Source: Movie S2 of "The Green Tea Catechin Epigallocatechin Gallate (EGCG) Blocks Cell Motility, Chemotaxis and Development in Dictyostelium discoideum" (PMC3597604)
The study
The authors expose starving amoebae of this social amoeba to catechins and examine development, cAMP signalling, cell movement and gene expression.

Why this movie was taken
To view cAMP signalling across a cell layer. Washed AX4 cells (the methods say they express a cAMP FRET sensor, not used in this imaging) were plated as a monolayer on 1% agar. Left column: no treatment; right column: 3 mM EGCG in the agar. Top row: dark-field images, with no fluorescent marker; cells responding to cAMP change shape and look lighter when elongated and moving, darker when less motile. Bottom row: the same fields after subtracting images 1 min apart, which highlights changes in brightness. Images were taken every 30 s for 13 h. The printed clock runs from 04:30:00 to 17:29:30 (h:min:s), probably time since plating, though the caption does not say. No scale bar is visible in the frames supplied.

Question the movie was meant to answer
How do optical density patterns in the cell layer change over time with and without EGCG?

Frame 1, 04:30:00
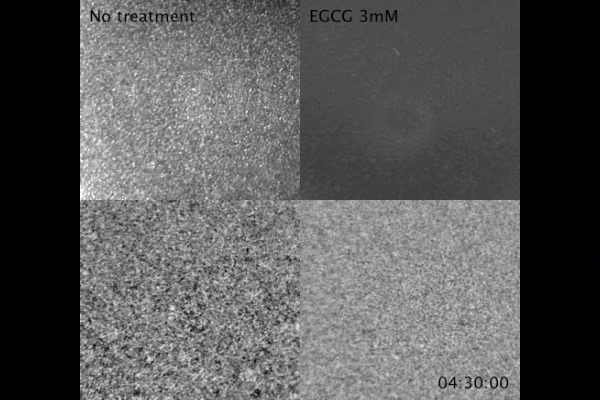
Starving Dictyostelium amoebae are switching from solitary feeding to collective development, and neither layer yet shows an organised signal. In other work, starved cells express the cAMP receptor cAR1, the adenylyl cyclase ACA and secreted phosphodiesterase. Cells that sense cAMP make and release more, then adapt while phosphodiesterase clears the signal, so pulses recur every several minutes and relay outward as waves. Each passing wave makes cells elongate and crawl toward its source, which scatters more light; repeated waves gather them into streams and mounds. The experiment asks whether EGCG alters this relay, read here through cell shape and movement rather than cAMP itself.

The untreated monolayer is still evenly spread, with granular texture and no streams or mounds. Its subtraction image shows strong, patchy change at about the scale of the grain, as expected if cells are moving or changing shape out of step, without bands or spirals. The EGCG layer scatters little light and changes only faintly over a minute, so its cells may be rounder or less motile, though lower density or different illumination could also explain the dimness. The faint ring there has no counterpart in the subtraction image, so it is not evidence of a wave. One frame cannot tell delayed signalling from blocked signalling.

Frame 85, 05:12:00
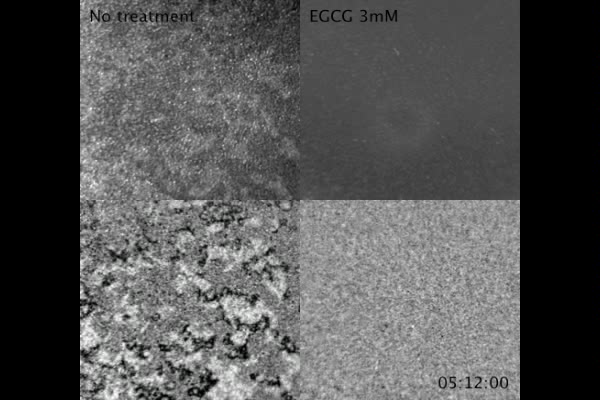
Neighbouring untreated cells have begun responding together, which suggests that cAMP relay is coming online. Out-of-step change gives way to small clusters by about 04:43, mainly in one half of the layer. Broader patches follow by 04:51, and by 05:12 irregular fronts cover most of the layer. Areas gaining light lie beside areas losing it, as expected where cells elongate in one place while neighbours round up again. The quieter ground between them probably holds cells that are adapted or waiting for the next pulse.

The fronts are short and broken, with no clear spirals or long-range waves. Excitability probably rises as cAR1 and ACA accumulate, but patchily, so pulses start at many sites and die out or collide. The cells have not gathered into streams or mounds, so signalling order precedes visible aggregation.

The EGCG layer still shows only fine, unstructured change. Its cells have not shown this coordination, though weak scattering could hide small responses, and delay remains possible.

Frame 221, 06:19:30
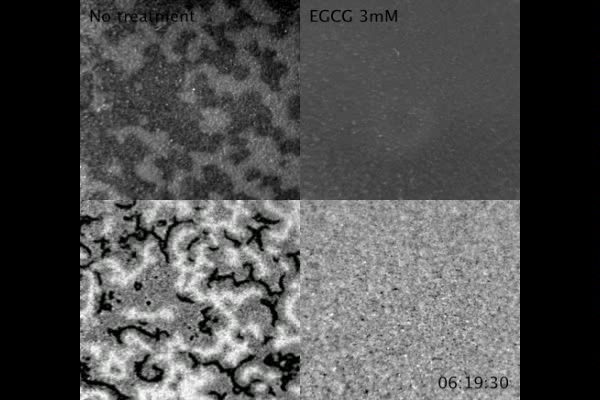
The untreated cells now relay cAMP strongly enough to recruit their neighbours into coherent waves. Fronts join into longer lines by 05:34, then sharpen into smooth arcs and open hooks by 06:09. The dark-field layer has resolved into light and dark domains, as expected if whole neighbourhoods elongate and relax together. Positive feedback through cAR1 and ACA, both rising in other work, probably lets each front excite the cells ahead, while adapted cells behind cannot respond at once.

Some waves have become self-sustaining spirals: one hook turns about a fixed core, and between 06:12 and 06:19 it completes a full turn in about 7.5 min. The layer's cycle has quickened to nearly the same value from about 9 min in the first hour, so re-entry probably now helps to set the rhythm. The cells still have not streamed or mounded.

The EGCG cells show slightly coarser, speckled change, perhaps from individual movement, but no fronts after more than an hour of organised signalling in the control. Relay there is at least strongly delayed, or its shape response is too weak to detect.

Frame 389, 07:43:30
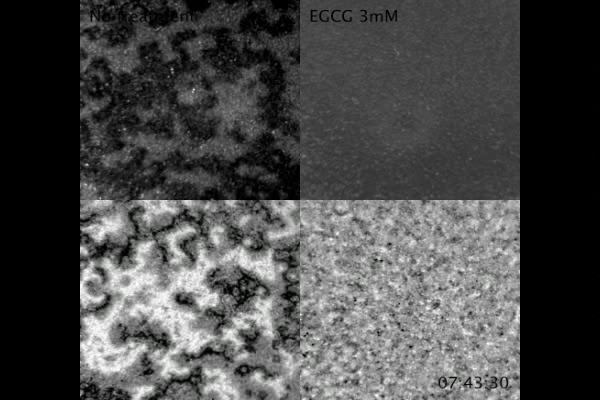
The untreated cells are now firing repeatedly from persistent local patterns, rather than relaying scattered one-off pulses. Each spot repeats about every 7.5 min at first and about every 8 min by 07:30, so the arrangement of fronts returns after two cycles (06:19 to 06:34, then 07:01 to 07:16). At least one spiral keeps turning around the same core for several cycles, so re-entrant waves, not only pacemaker cells, sustain the signal.

From 07:30 the smooth, thick fronts become thinner, ragged and beaded, with small loops, while the dark domains deepen. Cells may be rounding up more completely between pulses, or starting to bunch locally so that the sheet no longer responds evenly. No streams or mounds are evident yet.

The EGCG cells have also begun to pulse: from about 06:30 their speckle brightens and dims roughly every 6.5 min. Each patch that fires together is only about half as wide as in the control, and neighbouring patches are out of phase. These cells therefore probably signal periodically, but the signal does not spread into a shared front.

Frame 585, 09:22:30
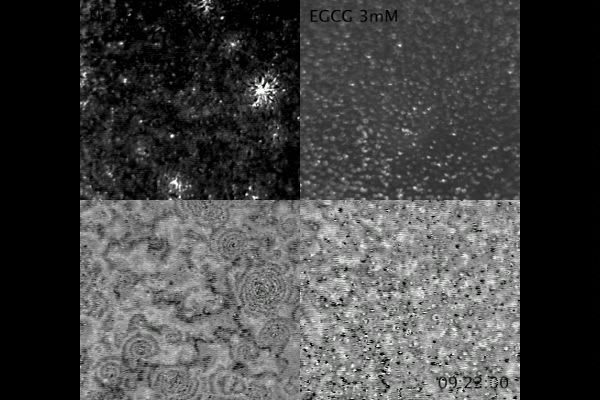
Untreated cells are now aggregating, having gone from relaying waves to collecting at signalling centres. The sheet's cycle lengthens to about 9 min and its broad fronts fade. A finely ringed patch appears by about 08:10, before any bright mass in dark field, and by 08:49 a compact aggregate is visible there. By 09:22 its cells form radial streams, and several smaller aggregates have followed.

Tight concentric bands now surround these centres. By about 09:00 the bands next to the largest repeat about every 5 min, while distant cells still take about 9. Quickening as development proceeds is known from other work (PMC6478855); here it begins locally, at the centre, and not across the sheet. Spirals and pulsing targets cannot be told apart there. The whole layer also dims steadily, which would weaken the broad fronts, as would cells leaving it.

EGCG cells become discrete, brighter points from about 08:33. Their change keeps repeating about every 7 min in small patches that are out of phase with one another, so local pulsing accompanies this early clumping or rounding up. There are still no shared fronts, streams or large centres, so long-range relay remains undetected.

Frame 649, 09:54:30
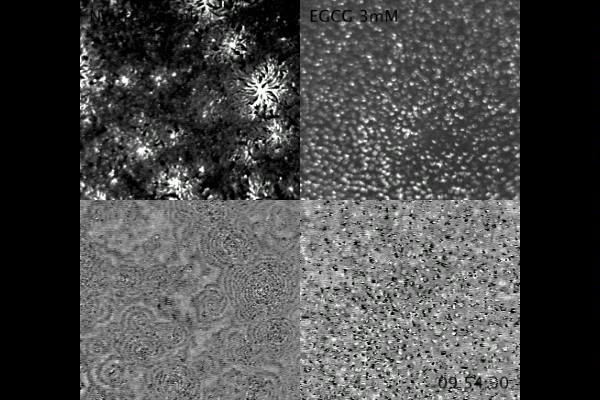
The untreated layer is dividing into aggregation territories, each supplying cells to its own centre. The largest aggregate's streams lengthen and branch outward as more distant cells join, while a second centre forms clear streams by about 09:43 and several smaller ones follow by 09:54. Its concentric bands, now repeating about every 4 to 5 min, spread across ground that held irregular fronts with a cycle near 9 min at 09:22. The faster centre is thus imposing its rhythm on surrounding cells, as in other excitable systems, where colliding waves cancel when each meets refractory cells and leave boundaries between territories. In other work, ACA concentrated at the cell rear releases cAMP to followers, and adhesion molecules help hold streams together; neither is visible here.

The EGCG layer gradually resolves into many bright, similarly sized points, and its punctate change becomes denser while the earlier 7 min rhythm grows harder to detect. Small clumps growing or rounding up in place would fit, as would single cells rounding up. The points stay dispersed, without streams or shared fronts, so local activity still does not become detectable long-range recruitment.

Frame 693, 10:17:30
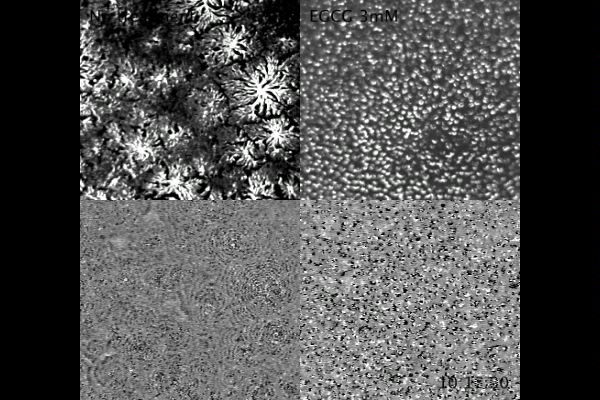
Streaming has now spread through most of the untreated layer, so aggregation is no longer confined to a few early centres. The largest centre extends branched streams outward, its neighbours follow by about 10:05, and radial streams fill much of the opposite half by 10:17. Dark lanes open between streams and around territories, probably ground vacated as cells join their neighbours. Dense streams should release more cAMP and attract more cells, reinforcing small differences in density.

One target beside the largest centre had concentric bands at 09:54 but only faint brightening in dark field; radial streams now converge there. Signalling therefore organised that territory before cells visibly collected. The remaining broad fronts largely fade after 10:05 as fine bands and streams take over, consistent with faster centres capturing the slower ground.

EGCG cells form more numerous, brighter points, including in previously dim regions. The points remain dispersed and change out of step, so local clumping or rounding up continues without detectable recruitment.

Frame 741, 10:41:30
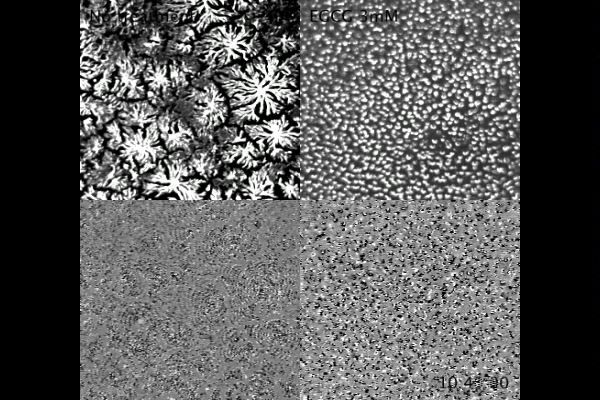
The untreated cells have now parcelled nearly the whole layer into separate aggregation territories. Dark lanes, still patchy at 10:17, join into continuous borders by about 10:29 and then widen slightly, as streams on either side thicken and draw cells away. The largest centre gains little new ground, probably because its neighbours hold the surrounding cells. The target beside it now has dense radial streams and a sharp boundary facing it, so a later centre kept its own cells rather than being absorbed. Concentric bands persist around many centres while the last broad fronts have gone, so each territory probably still follows its own pulses. A few patches between centres remain unstreamed.

EGCG cells form larger, brighter points, partly filling the dim region, and some lie in short chains. Paired gains and losses of light at many points suggest small movements or shape changes. That favours small clumps growing by local contact, though rounded cells remain possible; no shared front or stream links them.

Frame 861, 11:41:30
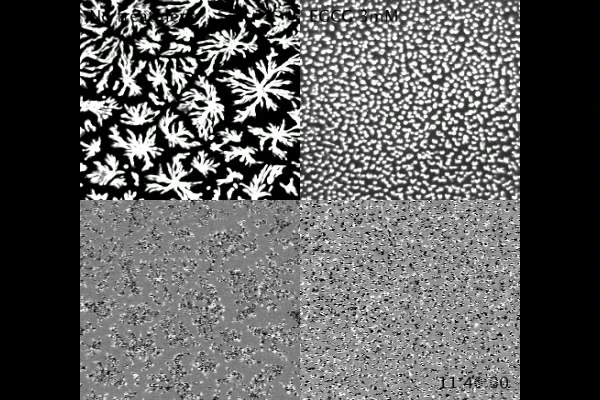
The untreated cells have largely finished being recruited and are now being drawn inward along their streams. Most remaining unstreamed patches resolve into streams by about 11:11, though one remnant persists beside a central aggregate. After that the territories shrink: outer stream ends withdraw, neighbouring branches merge and thicken, and the borders widen steadily. The borders are now almost unchanging from minute to minute, which strengthens the view that cells have vacated them. A few small clumps remain stranded there, probably cut off when streams broke.

Concentric bands weaken from about 11:11, and by 11:41 most change is speckle confined to the streams. Signalling has probably not stopped: a rhythm of about 3.5 to 4 min can still be measured around the largest centre. In other work, cAMP waves continue to travel through streams (PMC6478855), where continuous cell movement and saturated brightness would hide them here.

EGCG cells form larger, more even points, some fused into short rods, and the dim region nearly fills in. Their minute-to-minute change becomes finer but stays widespread, so the clumps remain active. They probably grow by contact with close neighbours, still without a shared front, territories or larger centres.

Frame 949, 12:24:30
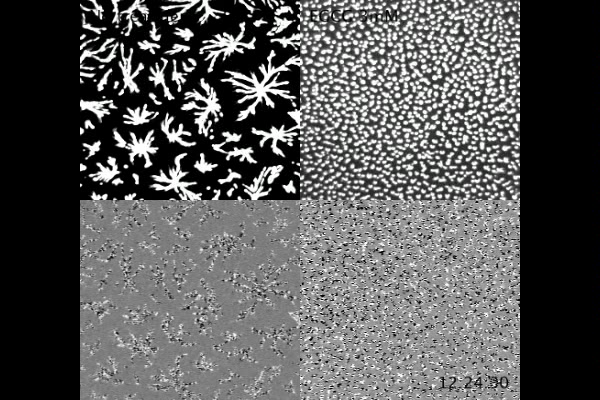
The untreated cells are now condensing the streams they already have rather than recruiting from the layer. The last unstreamed remnant beside the central aggregate is absorbed by about 12:02, and the territories then keep contracting: outer tips withdraw, branches narrow or merge, and bare ground widens. The largest centre keeps long arms while several smaller ones shrink to short-armed clusters, probably because its outer cells have farther to travel.

Some streams also break. Beads of cells separate along the lower edge of the central aggregate, and stranded clumps round up. In other work, secreted counting factor helps to break up streams, limiting group size (PMC6592521); tension or uneven cell supply could do the same here. Change over each minute remains confined to streams, with no bands resolved.

EGCG clumps become only slightly rounder and better separated, and their number hardly changes, so local gathering is near a plateau. Their punctate change persists without any shared shift of the field, so the clumps themselves are still active. No streams or dominant centres emerge.

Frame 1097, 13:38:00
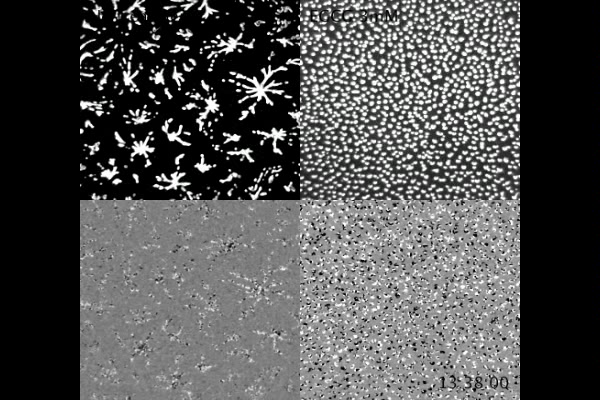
The untreated cells are now breaking their streams into many small groups, so much of each territory no longer feeds one centre. Outer branches pinch into beads, clearly by about 13:02, and fragmentation then spreads inward around most centres; the number of separate bodies roughly doubles between 12:30 and 13:38. The beads stay in line along the former streams, so inward transport has slowed or stopped there. Only the largest centre keeps several long, continuous arms, though their tips also bead. Cells in each bead probably cohere more strongly with one another than along the stretched stream, with counting factor or exhausted supply favouring breakage. Such groups could form separate mounds, but no tips are visible. Minute-to-minute change falls further, consistent with less movement, although saturation still hides the interiors.

EGCG clumps become rounder without merging into larger centres, and they hold their positions over half an hour. Their finer change gives way to coarser flicker from 13:02, with no shared shift of the field to explain it. Clumps are therefore probably changing shape or turning in place, independently of one another, and have not become inert.

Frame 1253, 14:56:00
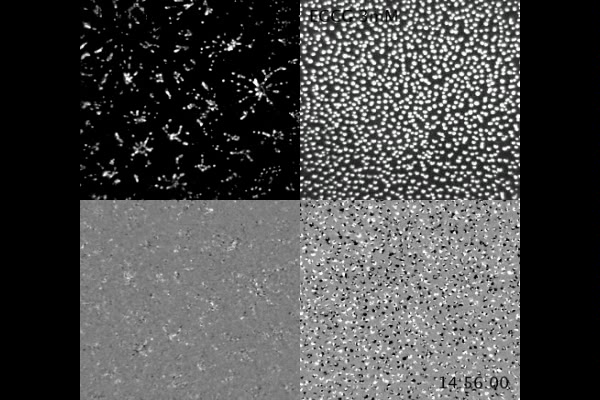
The untreated cells are subdividing from streams into many compact groups, and even the centres no longer look like single mounds. From about 14:17 clumps become distinct within former solid hubs. By 14:56 the largest centre's arms are beaded, and its hub is a dimmer core edged by small bright clumps. The groups stay where they formed, so inward transport has nearly stopped. Each probably becomes its own mound, with tight cell adhesion favouring local cohesion over rejoining; no tips are resolved.

The aggregates also dim steadily, and more obviously after 14:30, when the last saturated bodies fall below the display limit. Rounding, compacting cells or mounds rising out of focus could scatter less light. Some clusters near the lower edge fade first, which argues against falling illumination alone. Losing saturation may also reveal subdivisions that were already there. Minute-to-minute change weakens, though dimming itself lowers that signal.

EGCG clumps become slightly rounder with darker gaps, shrink and fade a little, and keep flickering independently. They do not merge into larger centres, so their local gathering has reached a plateau without long-range recruitment.

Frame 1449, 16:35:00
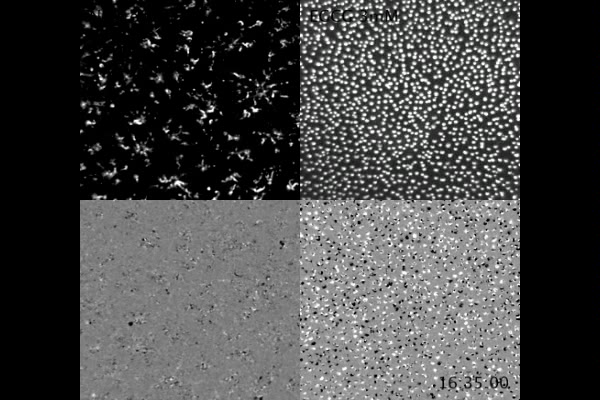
The untreated groups are probably entering multicellular morphogenesis, with mounds forming tips and extending into fingers. They keep dimming until about 15:29, stay faint at 15:45, then brighten from 16:02 into elongated, curved or hooked bodies pointing in many directions. The largest centre's beaded arms become short rods splaying from the old pattern. The recovery, with its change of shape, argues that the earlier dimming came from mound compaction or rising out of focus rather than cell loss. In other work, prestalk cells sort to a tip (PMC6478855) that organises extension through continued cAMP signalling; neither is resolved here.

From about 15:50, small bodies brighten abruptly within a minute or two at scattered sites, and usually stay bright. Raised fingers that tip onto the agar, and so present their whole length to the light, would do this; a finger swinging into focus is also possible. The weaker change around the clusters fits slow movement.

The EGCG clumps become smaller, rounder and more separated, consistent with compaction, and dim throughout the field. They still flicker independently, but neither elongate nor join, so they show no comparable morphogenesis.

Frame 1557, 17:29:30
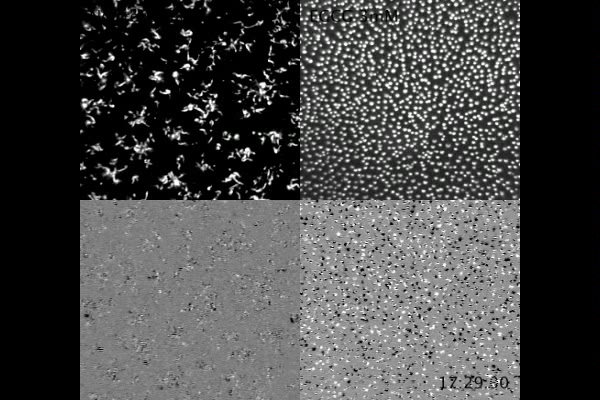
The untreated groups continue multicellular morphogenesis, probably as fingers that lengthen and increasingly lie on the agar as early slugs. Their bodies brighten and extend into longer, curved rods, most clearly between 16:53 and 17:11, and more then appear in the dim upper region, so the groups are not synchronous. Abrupt local gains of light recur at new sites, most often around 16:40 to 17:00, and leave lasting bright rods. That favours raised fingers tipping onto the agar, though no fall is followed directly. Most bodies stay within their old clusters, so sustained slug migration is not evident, nor are stalks or spore heads.

The EGCG clumps stay separate and round, shrinking and dimming across the whole field, perhaps through compaction. Their flicker persists, although the fine horizontal marks from 17:02 probably include line jitter. Over 13 h these cells pulsed in small, unsynchronised patches and gathered locally, but showed no detectable long-range waves, streams or fingers. That fits cAMP signalling that continues locally while its long-range relay fails; this movie does not report cAMP itself, and later recovery remains untested.

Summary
Starving Dictyostelium amoebae relay cAMP: in other work, cells that sense a pulse release more, adapt, and recover as phosphodiesterase clears it. Here the relay is read only through cell shape and movement. Untreated cells change out of step at 04:30, form broken fronts by 05:12 and broad waves with a rotating spiral by 06:19, repeating about every 7.5 min. A finely ringed patch appears by about 08:10, becomes a compact centre by 08:49 and has streams by 09:22. Its bands quicken to about 4 min while distant cells still take about 9, and they spread outward as territories divide nearly the whole layer by 10:41. Streams then contract, bead by about 13:02, and break into many groups by 14:56. These dim, then brighten from 16:02 as elongated bodies, probably fingers and early slugs by 17:29.

EGCG-exposed cells scatter little light at first. From about 06:30 to 09:30 they pulse roughly every 6.5 to 7 min, but only in small patches out of phase with one another. They become discrete points from about 08:33 and larger clumps by 10:41, then round up, shrink slightly and stay dispersed to the end, without shared fronts, streams or fingers.

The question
The movie answers the descriptive question clearly. Without EGCG, optical density goes from fine grain (04:30) to broad fronts (06:19–07:43), then to concentric bands and streams (10:41), and finally to separate groups that elongate (13:38–17:29). With EGCG, it goes from faint, nearly uniform texture to locally pulsing speckle (06:30–09:30), then to many evenly dispersed clumps with unsynchronised change (10:41–17:29).

It answers the mechanism only partly. Periodic local change without waves or streams fits impaired long-range relay, with local signalling preserved, but cAMP was not imaged here. In the study's sensor movie at the same dose, cAMP pulses about every 5 min in separate mounds, which supports this reading. One field per condition cannot show reproducibility, and later recovery remains possible.

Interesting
1. EGCG cells keep a pulse but lose its reach. Their 6.5 to 7 min rhythm covers patches about half as wide as in the control, and many small clumps follow. The rhythm and gathering are clear; whether the pulses cause the clumps is not. Image the cAMP sensor while clumps form, and repeat with adhesion mutants and with cells lacking ACA.

2. EGCG clumps flicker out of step through 17:29. Image drift is too small to explain it, so I am fairly sure of activity, but the EGCG subtraction image is displayed at higher gain, so it cannot be compared directly with the control. Clumps may rotate, change shape or pulse cAMP. Image the sensor in clumps with equal scaling and fixed-cell controls.

3. Untreated streams break into many groups (13:02–14:56), so a territory does not set final group size. Breakage is clear. Counting factor, loss of adhesion or exhausted cell supply could cause it. Vary cell density, and compare mutants that lack counting factor with ones that oversecrete it.

